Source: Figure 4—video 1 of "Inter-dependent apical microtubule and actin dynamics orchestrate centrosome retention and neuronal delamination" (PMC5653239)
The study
The authors use live-tissue and super-resolution imaging of the embryonic chick spinal cord to study the cytoskeleton at the apical ends (end-feet) of neuroepithelial cells, and how newborn neurons detach from the ventricular surface (delamination).

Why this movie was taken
It looks at cells with a small apical end-foot, typically 1–2.5 µm across, which the authors take as characteristic of delaminating cells. Neural tubes were electroporated with EB3-GFP (green, growing tips of polymerising microtubules, seen as moving comets) and F-tractin-mKate2 (red, actin, including the actin cable at the cell edge). Living explants are viewed en face, looking onto the apical surface; no drug is mentioned. Frames are maximum intensity projections of deconvolved stacks. Left panel: both channels; right panel: same field, green only. Larger end-feet are also in view, and no label marks the cell of interest. The printed clock runs from 0.0 to 53.0 s; the caption gives 2.6 s between images, which may not match the number of distinct frames. No scale bar is visible.

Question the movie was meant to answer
In end-feet of reduced area, where do growing microtubule tips appear, how do they move, and how do their positions relate to actin?

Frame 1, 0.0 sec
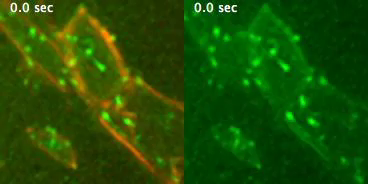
The apical surface of the neural tube is a mosaic of neuroepithelial end-feet, each ringed by an actin cable coupled to its neighbours at adherens junctions. In other work, a newborn neuron constricts this ring, sheds its apical tip and withdraws its process from the ventricle. EB3 binds the stabilising cap of polymerising microtubules, so each comet reports a growing plus end, while stable or shrinking microtubules stay unseen. The movie asks where these ends grow as the end-foot narrows, and whether they meet the actin cable.

At the start, microtubules are already polymerising in every labelled end-foot. F-tractin outlines several large, adjoining end-feet; the dark surroundings are probably unelectroporated neighbours. In the elongated central end-foot, some EB3 comets lie in the interior, one with a faint tail suggesting growth toward its brighter head, while others sit on or beside the actin border. Apart from this group, a small, spindle-shaped end-foot has a thin, weaker actin outline and several EB3 puncta crowded inside, some near its edge. It is the likeliest reduced end-foot, though without a scale bar its size, and whether it is delaminating, remain unconfirmed. Projection could also place comets over actin lying at another depth, and motion needs later frames.

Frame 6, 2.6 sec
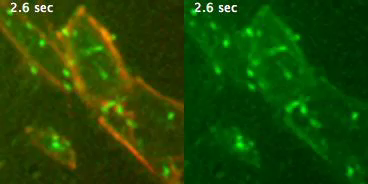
Microtubule plus ends are turning over within seconds, while the actin cable holding each end-foot's shape stays put, so no constriction is detectable in this interval. In the central end-foot, the tailed EB3 comet has probably advanced a short way in the direction of its head, supporting the earlier reading of its polarity, and has dimmed. Nearby, EB3 now forms a streak reaching toward the actin border. Where this end-foot meets its lower neighbour, two separate puncta have given way to a curved EB3 signal, either one bending path or several ends close together. At one junctional corner, puncta have faded, suggesting that those ends stopped growing or left the imaged depth.

In the small end-foot, the scattered puncta have become a brighter central cluster, with less EB3 near its actin outline. Growing ends may be converging there, or microtubules may be growing along the apicobasal axis and appear bunched in projection. One time step cannot separate movement from new growth.

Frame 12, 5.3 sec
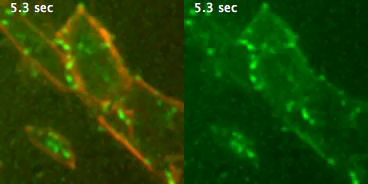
Growing microtubule ends now reach the actin border of the central end-foot. Its interior streak has faded, leaving weak puncta, while a short EB3 signal now touches the facing actin cable. That fits a plus end growing out to the cortex, although the punctum already on that border could have shifted instead. The tailed comet has nearly vanished, so its end probably paused, began shrinking or left the imaged depth. Along the opposite border, EB3 puncta form a chain following the actin. These ends may be growing along the cable or arriving at it separately, and some could belong to the adjoining cell. The curved EB3 signal has separated into distinct puncta, favouring several ends over one bending microtubule.

In the small end-foot, the central cluster has spread into puncta along the long axis, mostly inside the actin outline. This weakens the idea of sustained convergence. Its outline looks sharper but no smaller, so constriction is still undetected.

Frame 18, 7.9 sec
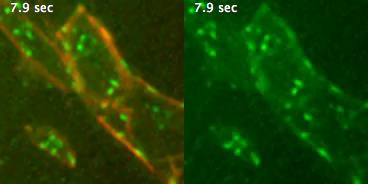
Microtubule growth has moved to new sites within one time step, while the actin borders hold their positions. Along one side of the central end-foot, the EB3 chain has largely given way to dim, diffuse signal. Those ends probably stopped growing at the cortex or left the imaged depth; such synchronous loss argues against sustained growth along the cable. Bright puncta now occupy two interior regions that held only weak signal, perhaps new growth or plus ends growing up into the imaged depth. In the lower neighbour, EB3 streaks lie parallel to the actin cable, as expected of ends growing along it, though their direction is unclear.

In the small end-foot, EB3 puncta form a loose central cluster, and an elongated punctum now lies near one pointed tip, beside the actin outline. It may be the outermost earlier punctum, advanced toward the tip. Growth therefore seems to reach the edge while most ends stay interior. The outline shows no clear narrowing.

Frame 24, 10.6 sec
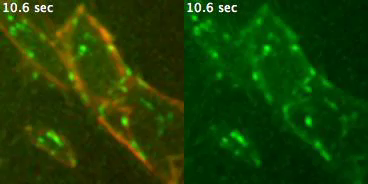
Microtubule ends keep renewing at the actin cable while the cable stays in place. In the central end-foot, EB3 puncta are again distinct along the border where the chain had blurred, so the synchronous loss I inferred there is doubtful; image smoothing may have hidden some ends. The paired interior comets are gone, and EB3 signals now sit closer to the opposite actin border, as expected if those ends grew outward, though new comets could have replaced them. On that border, one punctum has probably advanced along the actin, and another has appeared farther back.

In the small end-foot, the loose cluster has given way to a bright streak along the long axis, with weaker puncta beside it. This could be one elongated comet or several aligned ends, and its direction is unclear. The punctum at the pointed tip has dimmed, probably because growth stopped at the edge or left the imaged depth. Most growth therefore remains interior, without detectable constriction.

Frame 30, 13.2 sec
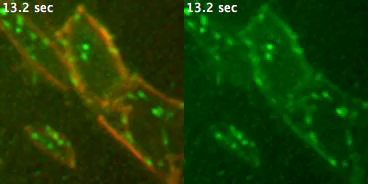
Several microtubules are probably growing side by side in the small end-foot. Its bright EB3 streak has given way to a row of separate puncta along the long axis, with other puncta nearer the opposite side. This favours several aligned ends over one long comet, although new ends may have replaced the old ones. On that opposite side, one punctum has shifted toward the second pointed tip, as an end growing outward from the middle would. The tip that held EB3 earlier has only faint signal, and the outline has not measurably narrowed.

In the lower neighbour, the leading EB3 signal beside the actin cable has advanced along it, which supports growth parallel to the cable. The signal behind it now lies about one comet step farther back, so it is either an end growing the opposite way along the same cable or a new end. Bright puncta have also appeared in its interior, away from that cable.

In the central end-foot, border puncta have faded, notably at the corner shared with this neighbour. Two bright puncta sit in the upper interior, in the same small region that held EB3 at 0.0, 7.9 and 10.6 s, while the actin stays in place. Growth may be starting repeatedly from one site, possibly the centrosome, from which EB3 comets extend in apical end-feet of this tissue (PMC7252506).

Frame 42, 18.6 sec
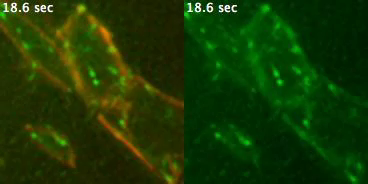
Microtubules in the central end-foot are growing outward from one interior region. The two puncta there have probably separated: at 15.9 s one tailed comet lies farther down the long axis, while another has shifted toward the opposite end, where EB3 reaches the actin border by 18.6 s. This divergence suits ends leaving a common origin, perhaps the centrosome. Two comets now lie one behind the other on the downward path, approaching the lower neighbour, so a second end may follow the first or one comet may be broken.

In the lower neighbour, the interior comet has probably grown out to the opposite actin cable and then turned along it, since EB3 has moved on the cable toward the corner shared with the central end-foot. On the first cable, the leading comet reached the far corner while the punctum behind it stepped back the other way, so plus ends probably grow in both directions beside that actin. Puncta near the border shared by these cells seem to pass into the central end-foot. One microtubule cannot cross both membranes, so new ends or overlapping depths are likelier; sub-apical protrusions that run beneath neighbours and contain EB3 comets are known here (PMC8995095).

In the small end-foot, the row of puncta has condensed into a streak just inside one long side. On the other side, EB3 reached the pointed tip's vicinity at 15.9 s and a second punctum now follows the same path. The outline has not measurably narrowed.

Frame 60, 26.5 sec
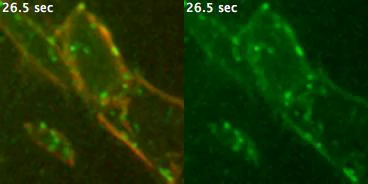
A microtubule end in the central end-foot has grown through the interior to the actin cable. One long-tailed comet continued down the path and reached the border facing the lower neighbour by 23.8 s, having crossed nearly half the cell's length in about 10 s; its tail confirms the direction. EB3 still sits at that border, so growth there may have slowed or other ends arrived. EB3 has returned to the interior site from which comets diverged earlier, and one of two puncta there has shifted toward the nearer side border while the other barely moved. On the outer border, a bright EB3 punctum has hardly moved along the actin, so an end may be held or growing slowly there.

In the small end-foot, the punctum following the earlier one grew into the pointed tip opposite the tip reached at 7.9 s. EB3 overlapped its actin at 21.2 s, then vanished. Two successive ends have thus probably used one route from the middle to this tip. Another punctum appeared on the actin of a long side and stayed nearly still, and the streak has dispersed, without clear narrowing.

In the lower neighbour, two EB3 puncta on the first cable moved back toward the central end-foot between 23.8 and 26.5 s, opposite to the earliest comets, which supports antiparallel growth beside the actin. On its opposite cable, the comet that had turned along the actin reached the shared corner.

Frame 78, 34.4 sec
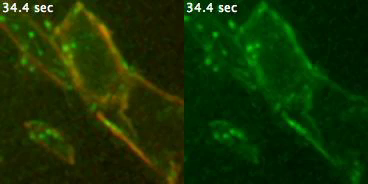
Microtubule ends keep running along the actin cables in more than one direction. On the lower neighbour's first cable, two EB3 puncta moved in even steps back toward the central end-foot, merging into a streak by 34.4 s. Their constant step over successive images makes real movement likelier than separate ends arising in sequence, and implies microtubules of opposite polarity beside one cable. On the outer border of the central end-foot, the punctum that had hardly moved since about 21 s stayed until 29.2 s; EB3 then appeared farther along the actin at 31.8 s and near the junctional corner at 34.4 s. An end may therefore have paused at the cable and resumed growth along it, although a new end could have replaced it.

The comet at the border facing this neighbour did not stall, as I had suggested. It kept advancing obliquely to the junctional corner, then dimmed, so growth probably stopped there or left the imaged depth. The paired interior puncta vanished and others arose nearer the central end-foot's side border. In the adjoining end-foot on that side, EB3 puncta became abundant, and one probably advanced along its outer cable.

In the small end-foot, EB3 advanced into the pointed tip with the stronger actin by 31.8 s and was gone by 34.4 s, so ends reach both tips only briefly. Elsewhere it formed a curved streak, then puncta and a faint arc following the actin outline at the other end, still without clear narrowing.

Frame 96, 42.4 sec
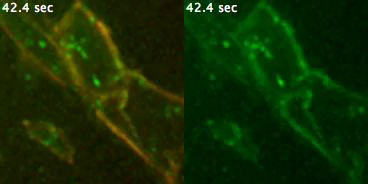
Microtubule growth in the central end-foot has restarted in its interior after a lull at 37.1 s. The cluster at its side border gave way to puncta lower along that border. A bright punctum then appeared just inside, near the interior site from which comets have repeatedly spread, and now a row of puncta slants away from it into the cell. This strengthens the case for one origin of growth, such as the centrosome. A separate comet lies farther down the long axis, its tail pointing back up the cell, so it is probably growing toward the lower neighbour. It lies far from the earlier punctum for one time step and is likelier another end than the same one.

On the lower neighbour's first cable, EB3 continued stepwise to the corner by the central end-foot, completing its run opposite to the earliest comets. On its opposite cable, another punctum has moved toward the shared corner.

In the small end-foot, EB3 weakened from 37.1 s to a few dim interior puncta, with a faint signal at the pointed tip nearest the isolated strong actin spot. Its comets now stand out about half as strongly as at 21-34 s, whereas those in the larger end-feet are nearly unchanged and its own actin has dimmed no more than theirs. Bleaching or lost focus alone therefore explains little of this, and fewer ends are probably growing there. The outline has not clearly narrowed.

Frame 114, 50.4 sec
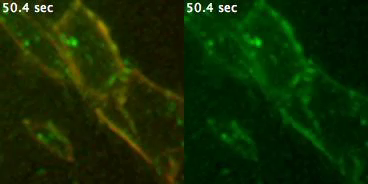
A microtubule in the central end-foot has grown down the cell's long axis to the border facing the lower neighbour. Its bright EB3 comet advanced with its tail trailing, confirming the direction I inferred, then dimmed near the actin and is now gone. Growth probably ended there, or the tip left the imaged depth.

The row slanting inward broke into scattered puncta, one of which shifted across the cell toward the opposite border, while bright EB3 again marks the interior site near the first side border. Ends are probably arising there repeatedly and growing outward, perhaps some toward the viewer. At the corner shared with the lower neighbour, a bright punctum was followed by several short streaks on and beside the actin, so several ends probably lie in both cells.

In the small end-foot, growth continues at the reduced level. EB3 formed a row across the interior and also appeared at a pointed tip, and it now marks central puncta and a streak beside one actin side, but these signals remain about as dim as at 42.4 s while comets elsewhere stay bright. Ends thus still grow both inside and near the cable, without clear narrowing.

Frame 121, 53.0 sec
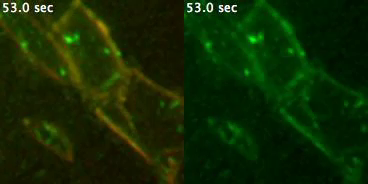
Microtubule growth in the small end-foot has reorganised without stopping: the central puncta and side streak have given way to a loop of EB3 around a darker centre, mostly just inside the actin outline. Several ends probably follow the curved cortex, though separate ends could form this pattern in projection. Its outline has not measurably narrowed over 53 s, so the movie shows active growth in a small end-foot, but not its constriction or detachment.

In the central end-foot, the bright EB3 beside the adjoining cell has stayed but split into a forked cluster, as expected if several ends arise or arrive there. Two puncta have appeared at the opposite side, one on the actin and one just inside. The corner streaks have mostly faded, while one has become a longer, dimmer streak alongside the border facing the lower neighbour, its direction unclear. New puncta also mark the adjoining end-foot and lower neighbour. Plus ends thus keep turning over within seconds, while the actin cables persist.

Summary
Neuroepithelial end-feet tile the ventricular surface, each bordered by an actin cable at its junctions. EB3 marks only growing microtubule plus ends, so the movie shows polymerisation, not the whole microtubule array. Throughout the 53 s, growth sites changed within single time steps while the actin borders kept their shape apart from a slow shared drift.

In the central end-foot, EB3 kept returning to one interior region, and comets spread outward from it more often than chance predicts. One grew down the long axis from about 13.2 s to the border facing the lower neighbour by 23.8 s, another around 42.4–47.7 s. On its outer border an EB3 punctum hardly moved from about 21 to 29 s, before EB3 appeared farther along the actin. In the lower neighbour, EB3 moved along one actin cable away from the central end-foot (about 7.9–15.9 s) and back toward it (from about 10.6 s, most clearly 23.8–39.8 s); on its opposite cable, comets moved toward the shared corner.

In the small, spindle-shaped end-foot, ends grew from the middle into one pointed tip (5.3–7.9 s and 26.5–31.8 s) and, twice in succession, toward the other (by 15.9 and 21.2 s). From 37.1 s its EB3 comets dropped to about half their earlier contrast and stayed low, while those in the larger end-feet hardly changed. Its area stayed constant to within a few per cent, and it did not detach.

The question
The movie answers it largely, for one small end-foot. Growing ends appear in its crowded interior, advance along its long axis and sides toward both tips, and reach the actin outline, usually for one or two images; one punctum on a long side stayed nearly still for about 8 s (23.8–31.8 s). Some runs can be followed over several images, but puncta are too crowded to identify a single origin. Growth along actin is clearer in the larger lower neighbour. Maximum projection cannot establish contact with actin, and faint EB3-channel outlines matching F-tractin could include bleed-through. The small end-foot covers about a quarter of the central one's area, but without a scale bar its absolute size, and delamination itself, remain unconfirmed. Apical reduction in chick neural tube was detected over hours (PMC5945229), so 53 s would not be expected to show it.

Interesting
1. EB3 travels both ways beside one actin cable in the lower neighbour, in even steps over several images, which implies antiparallel microtubules there. Confidence is moderate to high; successive new ends could still mimic part of it. Faster volumetric imaging with automated comet tracking would test it.

2. EB3 in the central end-foot returns to one interior region throughout, and comets diverge from it, as they do from the labelled centrosome in another movie of this study. The centrosome is the likeliest source, although it is unlabelled here and a non-centrosomal nucleation site is possible. Confidence is moderate. Adding a centrosome marker, with regrowth after microtubule depolymerisation, would test it.

3. EB3 in the small end-foot weakens from 37.1 s and ends as a loop around a darker centre, an arrangement also hinted at 7.9 and 42.4 s. Fewer ends may be growing, or growth may have shifted in depth; the loop may be microtubules bending along the confining cortex or chance puncta. Confidence is moderate for the weakening and low for the loop. Super-resolution tubulin and actin imaging, then following such end-feet until they withdraw or persist, would show whether either precedes delamination.

